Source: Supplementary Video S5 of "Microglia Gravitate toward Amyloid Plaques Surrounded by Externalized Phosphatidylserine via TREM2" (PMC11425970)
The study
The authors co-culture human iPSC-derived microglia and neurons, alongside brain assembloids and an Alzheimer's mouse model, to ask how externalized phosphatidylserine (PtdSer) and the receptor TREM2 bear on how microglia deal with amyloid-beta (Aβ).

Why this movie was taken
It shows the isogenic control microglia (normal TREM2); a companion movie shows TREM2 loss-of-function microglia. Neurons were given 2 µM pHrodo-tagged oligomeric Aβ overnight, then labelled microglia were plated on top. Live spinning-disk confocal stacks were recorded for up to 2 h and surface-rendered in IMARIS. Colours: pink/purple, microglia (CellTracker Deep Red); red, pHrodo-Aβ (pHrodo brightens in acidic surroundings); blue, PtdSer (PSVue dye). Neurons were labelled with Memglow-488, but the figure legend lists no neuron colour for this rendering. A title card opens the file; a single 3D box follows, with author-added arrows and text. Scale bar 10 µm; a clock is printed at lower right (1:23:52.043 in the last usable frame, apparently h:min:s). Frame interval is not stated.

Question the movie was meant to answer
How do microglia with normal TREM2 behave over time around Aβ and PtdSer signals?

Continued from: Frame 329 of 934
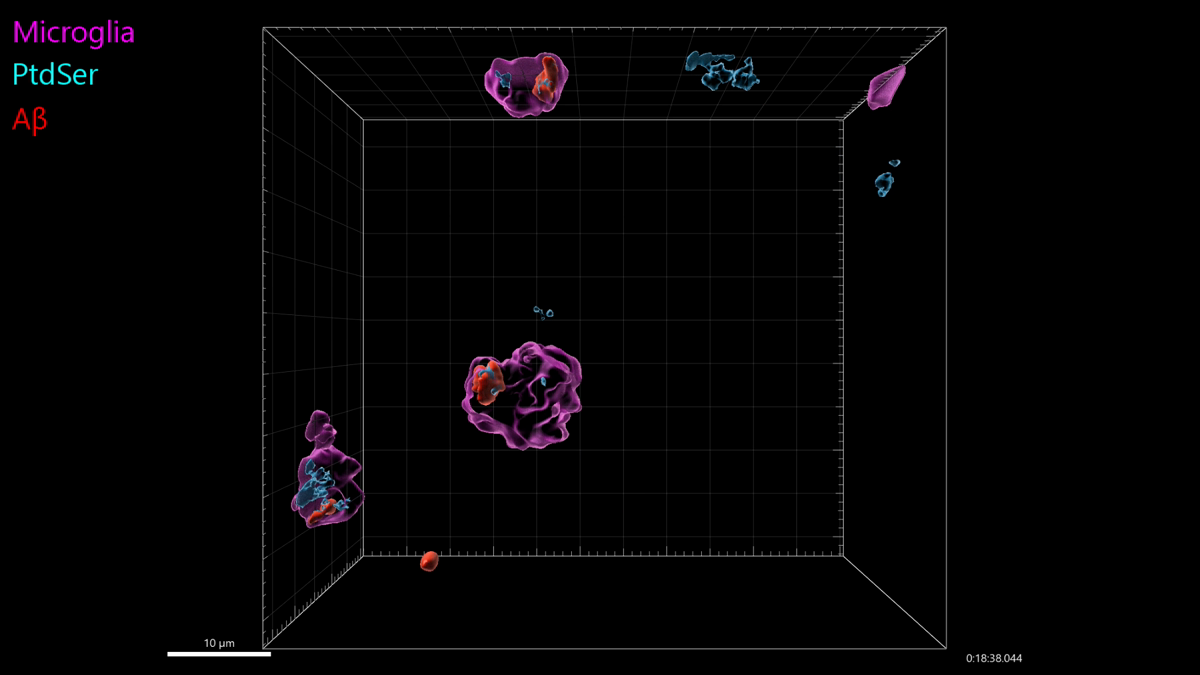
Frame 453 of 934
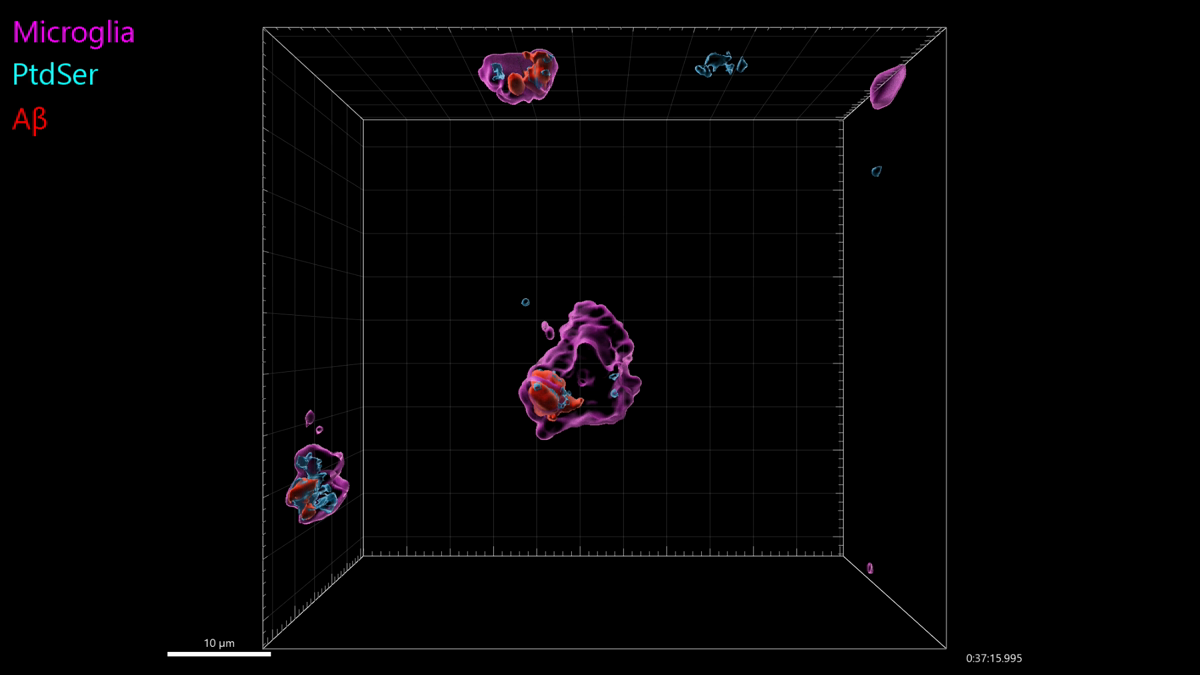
The largest microglion still holds its PtdSer-Aβ cargo after nearly 19 more minutes of crawling and reshaping, which strengthens the case for engulfment. Its Aβ signal grows from about 4 to 5 µm across, mostly after 31 min, while the upper microglion gains a second Aβ lobe by 28 min and keeps it. With no free Aβ body seen entering either cell, phagosome acidification or fusion is probable, though uptake of pieces too dim to be rendered is possible. PtdSer fragments reappear beside the main cluster, so the earlier suggestion that its membrane was being stripped away is weakened.

The left microglion slips in and out of the volume's side wall: its outline collapses at 22 and 34 min and recovers each time. Its Aβ is absent at 22, 31 and 34 min and present at 25, 28 and 37 min. At 31 min much of the cell is still in view, so rendering threshold or reshaping probably contributes as well. These swings are too fast and too reversible to be read as uptake and degradation.

The last free Aβ body disappears by 22 min without visible contact. The rendered Aβ is now confined to microglia, but selective retention or acidification there could produce this without capture of the free bodies.

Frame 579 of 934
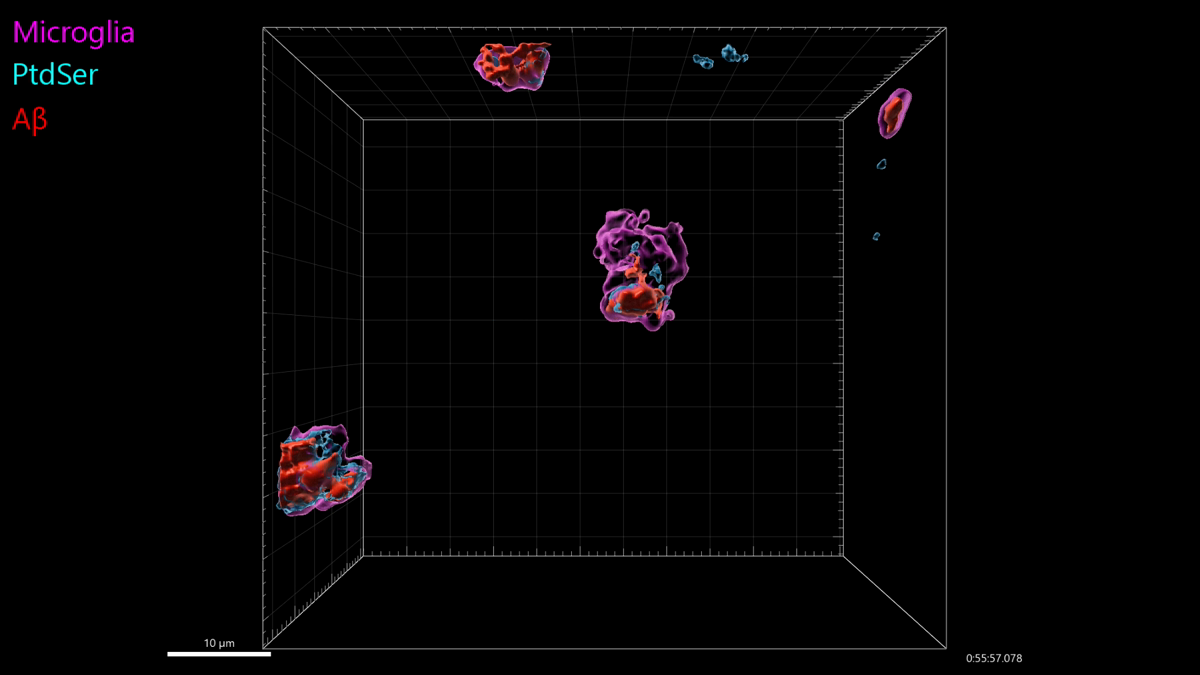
The microglia's acidic Aβ store expands in three of the four cells, most likely as phagosomes and endosomes acidify and fuse. In the upper cell the Aβ lobes merge, rising from about a quarter to more than half of an outline that itself shrinks by only about a tenth.

The left cell first collapses against the volume's side wall at 40 min, losing all rendered Aβ. It then returns with a sizeable mass at 43 min that is large by 47 min and still present at 56 min. Its outline grows about 1.7-fold over the interval while its visible Aβ grows almost sevenfold, so moving further into view probably explains part of the gain but perhaps not all of it. The upper-right cell, also a slice at the volume edge, first shows Aβ at 56 min. No free Aβ is seen entering any of them, but uptake of dim, not yet acidified oligomers would look the same.

The largest microglion crawls about 12 µm further and becomes more compact. Its cargo stays with it, trailing at the rear, as expected for enclosed material; its Aβ grows little beyond a thin extension inward, which argues against a uniform brightening of the label. The main free PtdSer patch remains uncontacted, so exposed PtdSer alone is not visibly drawing these cells in.

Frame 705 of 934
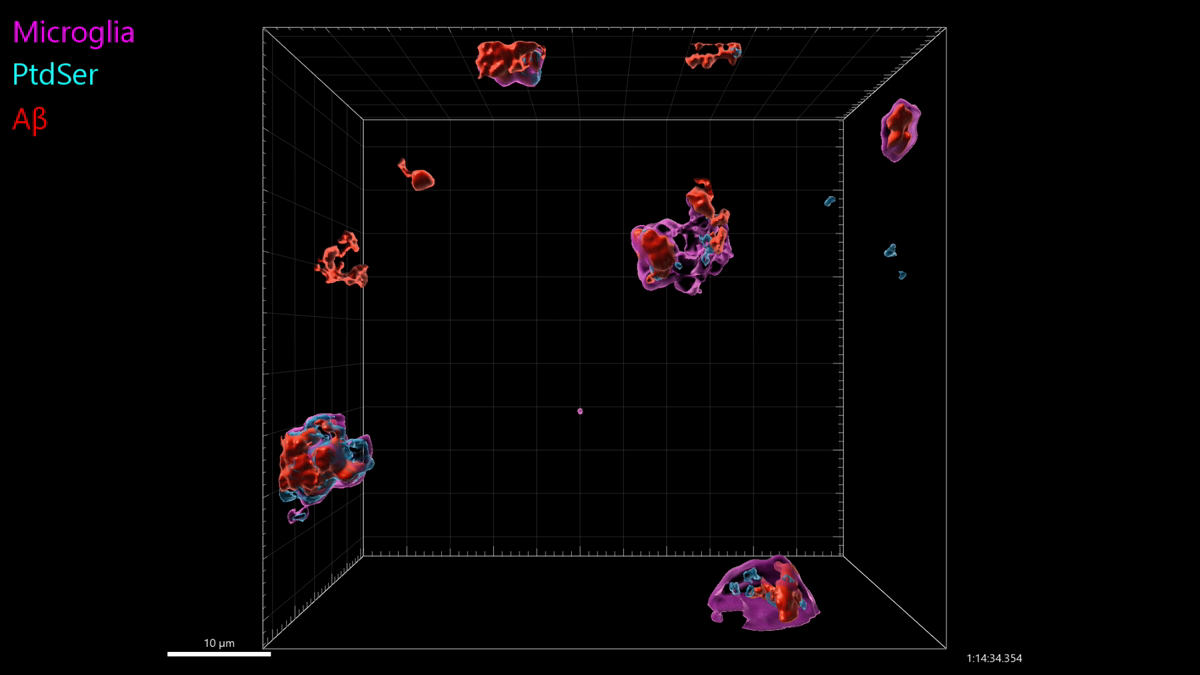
The large microglion meets or uncovers a second Aβ mass. At 75 min Aβ with PtdSer fragments appears at its upper right margin, much of it beyond the cell outline, while the original cargo swings to the opposite side. This could be a bite of neuron-loaded, already acidic material, or Aβ outside the cell that it is passing over. The original cargo also pokes past the outline at 65 min and is back against the cell body at 68 min, so the cargo may lie in an open cup at times, or the rendered surface may not cover all of the cell.

Aβ away from microglia reappears from 65 min, first at two sites and then at six by 71 min, some bodies enlarging. Its earlier confinement to microglia was therefore temporary and not clearance. The branched shapes suggest endolysosomes in unrendered neurites or cell bodies. One joins the long-lived free PtdSer patch, pairing the labels with no rendered microglion in contact. Three vanish by 75 min; none is seen moving into a microglion, and one was far from every cell, so their loss does not explain the second mass.

A fifth microglion shows as a sliver at the volume's lower edge at 65 min, carries PtdSer and Aβ at 68 min, is a cargo-free slice at 71 min, then expands with cargo again at 75 min. Those changes follow how much of it is in view; its cargo was probably acquired elsewhere.

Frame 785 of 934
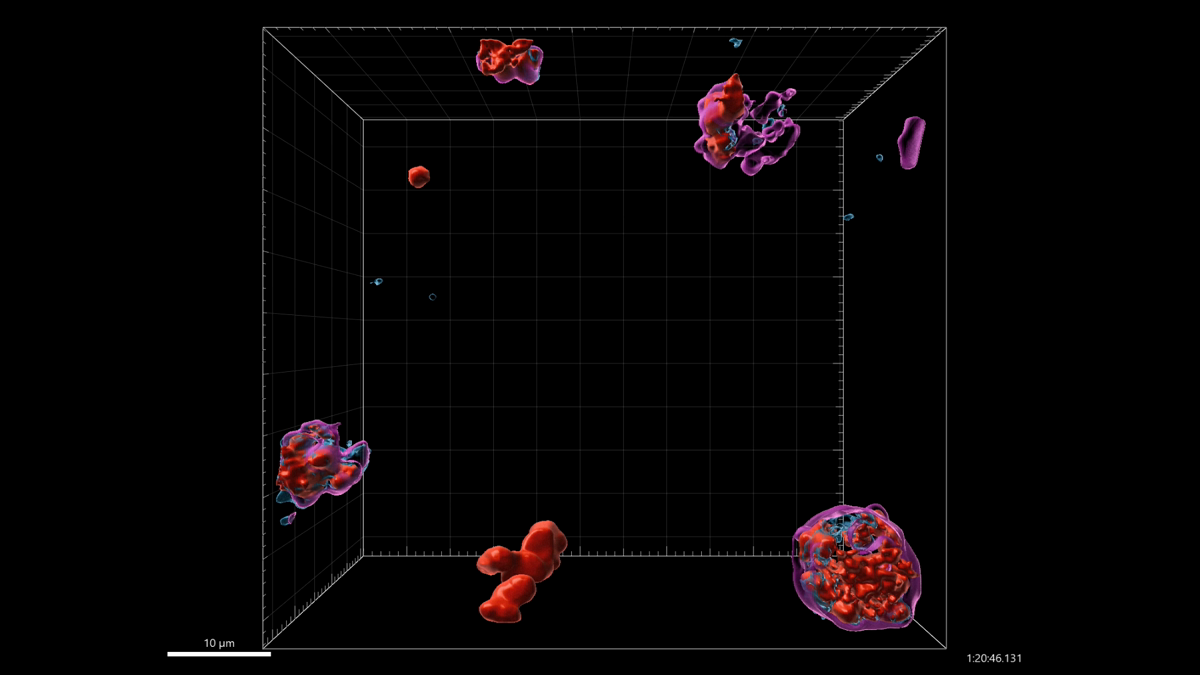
The fifth microglion crawls roughly 9 µm into the volume, revealing a rounded cell about 12 µm across. Acidic Aβ packs most of it and PtdSer fragments lie among and around the Aβ, as expected for a phagocyte crowded with endolysosomes. The cargo travels with the cell, supporting internalization, probably before arrival.

The large microglion jumps about 10 µm between 74 and 77 min, with Aβ in its compact side while its other side becomes a lacy network of thin processes. The second Aβ mass is no longer separate by 77 min, and the cell's visible Aβ has fallen by about 40%, so the mass was more likely left behind or dimmed than retained, although part could be hidden behind the cell surface. By 80 min the cell nears a free PtdSer-Aβ body. The body's Aβ vanishes as the cell's own Aβ extends toward that spot, but a PtdSer fleck stays outside the cell. This is a capture candidate, not a seen engulfment; if it was a bite, the PtdSer was not all taken with the Aβ.

The upper-right microglion loses its rendered Aβ as its visible slice narrows, probably too fast for degradation. A lobed, PtdSer-free Aβ body about 10-12 µm long appears away from microglia, perhaps acidic compartments of an unrendered cell entering the volume.

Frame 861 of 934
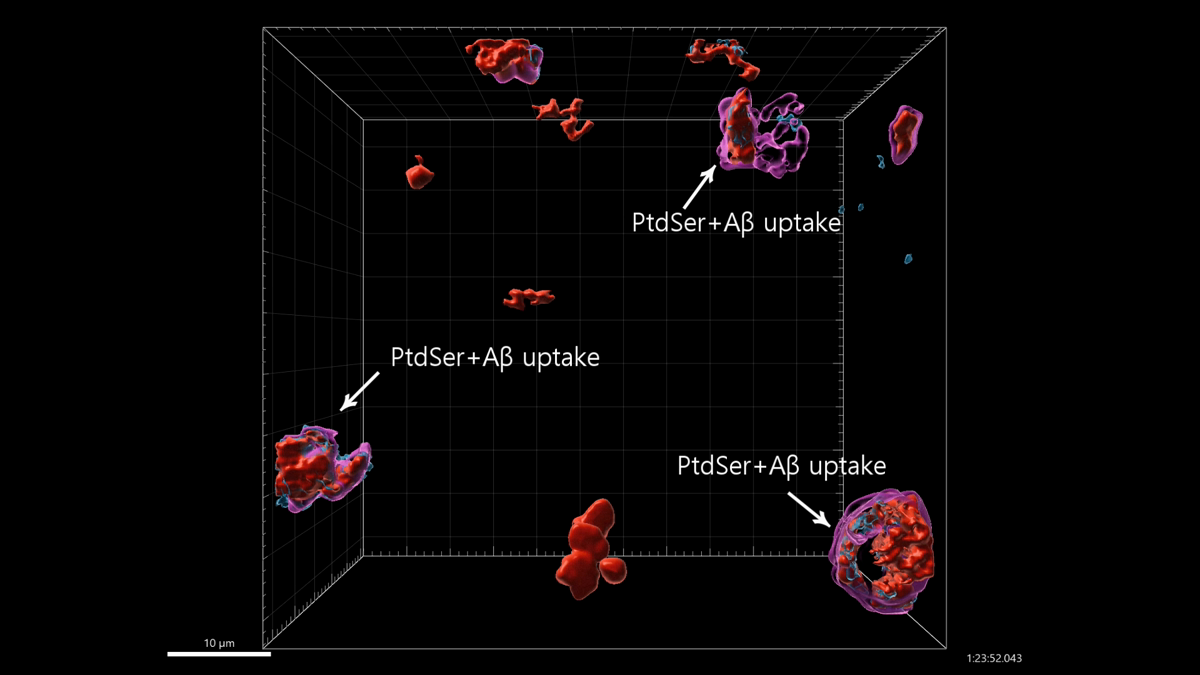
The microglia keep rearranging cargo they already hold. In the roughly 3 min since 80 min, the fifth cell moves about 3 µm toward the volume's side wall, which now seems to cut its far side, and its packed Aβ opens into a crescent around a cargo-free space, with PtdSer fragments still among it. That space could be the nucleus or a large vacuole.

The large microglion shifts about 2 µm. Its Aβ narrows and withdraws inside the outline, while a branched PtdSer-Aβ body appears just beyond it, where the supposedly captured body had been, so that capture is now doubtful. Two other branched Aβ bodies return within about 1.3 µm of sites where similar bodies sat at 71 min before vanishing. They are probably the same stationary, unrendered structures crossing in and out of focus, acidity or rendering threshold, so disappearance of free Aβ is poor evidence of uptake.

The upper-right microglion regains Aβ, confirming that its loss was not degradation. The lobed, PtdSer-free body moves about 7 µm and sheds a small piece without contact from any rendered microglion, so it is either loose debris or cargo of an unrendered cell.

The authors' "uptake" arrows mark three cells carrying both labels. Sustained co-movement supports internalization, clearest in the large and fifth cells, but entry and any need for TREM2 remain unshown.

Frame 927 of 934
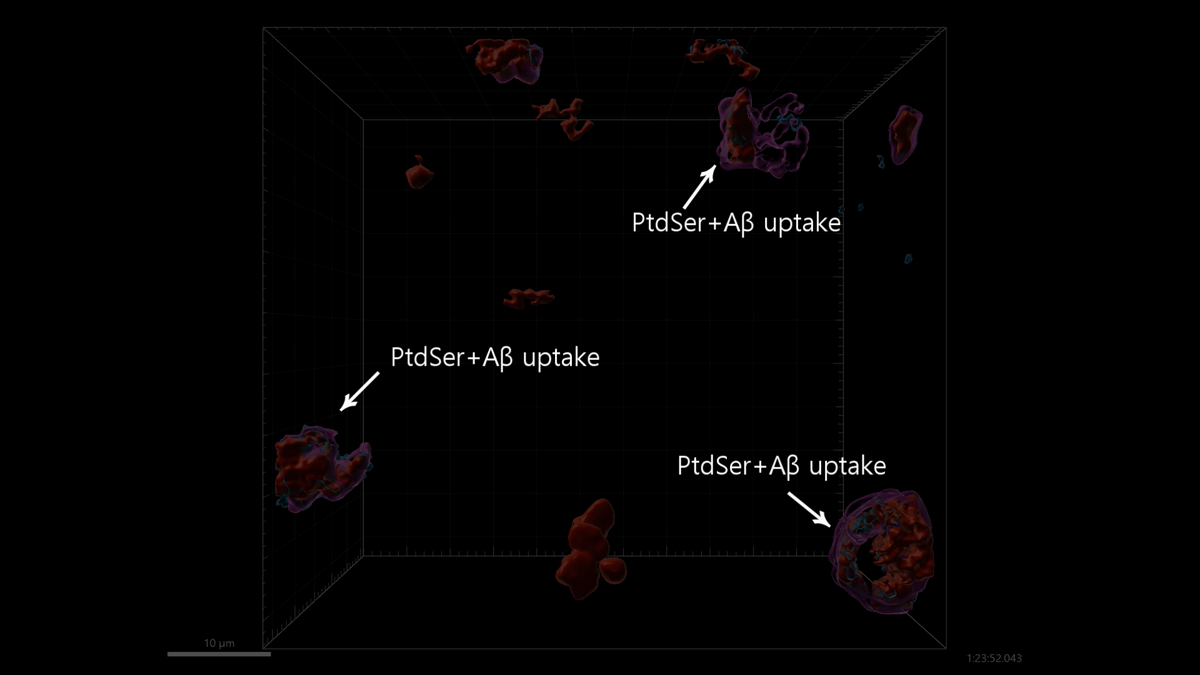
The microglia and their cargo do not change here: the clock stays at 1 h 23 min 52 s and the video is fading out, so the dimming is not loss of acidity or degradation of Aβ.

The held endpoint shows TREM2-competent microglia keeping acidic Aβ for long periods. Only the large and fifth cells were seen to crawl any distance; the other three are cut by the volume's walls, so their motility cannot be judged. All five rendered cells contain or overlap Aβ, and the three arrowed ones also carry PtdSer, whereas the cell at the right margin shows Aβ without visible PtdSer. Retention over tens of minutes of crawling, best followed in the large cell, fits storage in phagosomes and lysosomes; in other work microglia degrade fibrillar Aβ poorly because their lysosomes acidify too little (PMC5515861). Five Aβ bodies still lie outside any rendered microglion, only one clearly with PtdSer, so the field is not cleared. How the cargo entered, and whether PtdSer recognition by TREM2 guided it, would need captured entry events, the neuronal channel and the companion TREM2 loss-of-function movie with replicates.

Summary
In other work, TREM2 signals on binding PtdSer and Aβ (PMC6525155), PtdSer receptors drive actin-based engulfment (PMC9704538), and cargo then passes to acidic phagosomes and lysosomes. Here, recording opens with some cargo already associated with microglia: at 3 min the large cell holds a PtdSer-Aβ cluster, while separate Aβ and PtdSer bodies lie elsewhere. That cell crawls at about 1 µm/min, 35-40 µm net by 84 min, keeping Aβ with it as its outline reshapes, which supports internalization. By 56 min acidic Aβ fills more than half of the upper cell and much of the left one and has appeared in the upper-right one. Acidification, fusion or uptake of dim material could explain this, but these three cells are cut by the volume's walls, and the left cell's Aβ comes and goes with its visible outline. Aβ away from microglia disappears by 22 min, then reappears from 65 min, so the field is not cleared. A fifth cell, first a sliver at 65 min, comes in carrying abundant Aβ and PtdSer. At 84 min all five rendered microglia contain or overlap Aβ, and the three arrowed cells also carry PtdSer.

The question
Partly answered. The large and fifth microglia crawl and retain acidic Aβ with PtdSer; the large cell shows this from frame 197 through 579 to 927. The upper cell shows the steadiest Aβ accumulation, from 2% of its outline at 3 min to 28% at 37 min and 57% at 56 min. Entry is not shown. An Aβ pair abuts the upper cell at 6 min and is later gone, but free Aβ lay clear of the cell in between. The candidate near 80 min (frame 785) leaves PtdSer outside, and a similar body is back by frame 861. Other free bodies vanish and return at the same sites, so disappearance is not capture. Nor do the microglia consistently seek PtdSer, since patches remained uncontacted. The arrows in frame 927 mark co-localization, not engulfment events. In the companion movie, a TREM2 E2del/ins microglion rests against an Aβ body in the views from 24 to 78 min without enclosing it, and most such cells look nearly cargo-free. This fits a need for TREM2, but with one field per genotype and different starting cargo, it needs replicates.

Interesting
1. Aβ expands in the upper microglion by 56 min, but little in the large cell over the same period. Microglia may differ in phagosome maturation or hidden load. Confidence is moderate, because rendering and volume-edge effects remain. Pairing pHrodo-Aβ with a pH-insensitive Aβ tag, with and without bafilomycin, would separate uptake from acidification.

2. The large microglion keeps its Aβ on one side of the cell throughout, about 2-4 µm off centre. It trails in some steps near 47-56 min, but leads at 22 min and lies side-on in the 10 µm jump at 77 min. A fixed rear position is therefore not supported; the cargo may instead be a large, poorly mobile phagosome. Confidence is low, with one cell. Tracking lysosomes, centrosome and actin across many cells, then disrupting microtubules, would test this.

3. Large PtdSer patches away from rendered microglia shrink early, two of them to flecks by about 19 min, and the longest-lived is small by 56 min. Neurons might restore lipid asymmetry or shed membrane, though dye loss or bleaching is equally plausible. PtdSer in the left microglion rises meanwhile, but that cell is moving into view. Confidence in a biological cause is low. Re-adding PSVue, imaging neurons without microglia, and inhibiting flippases would distinguish these.

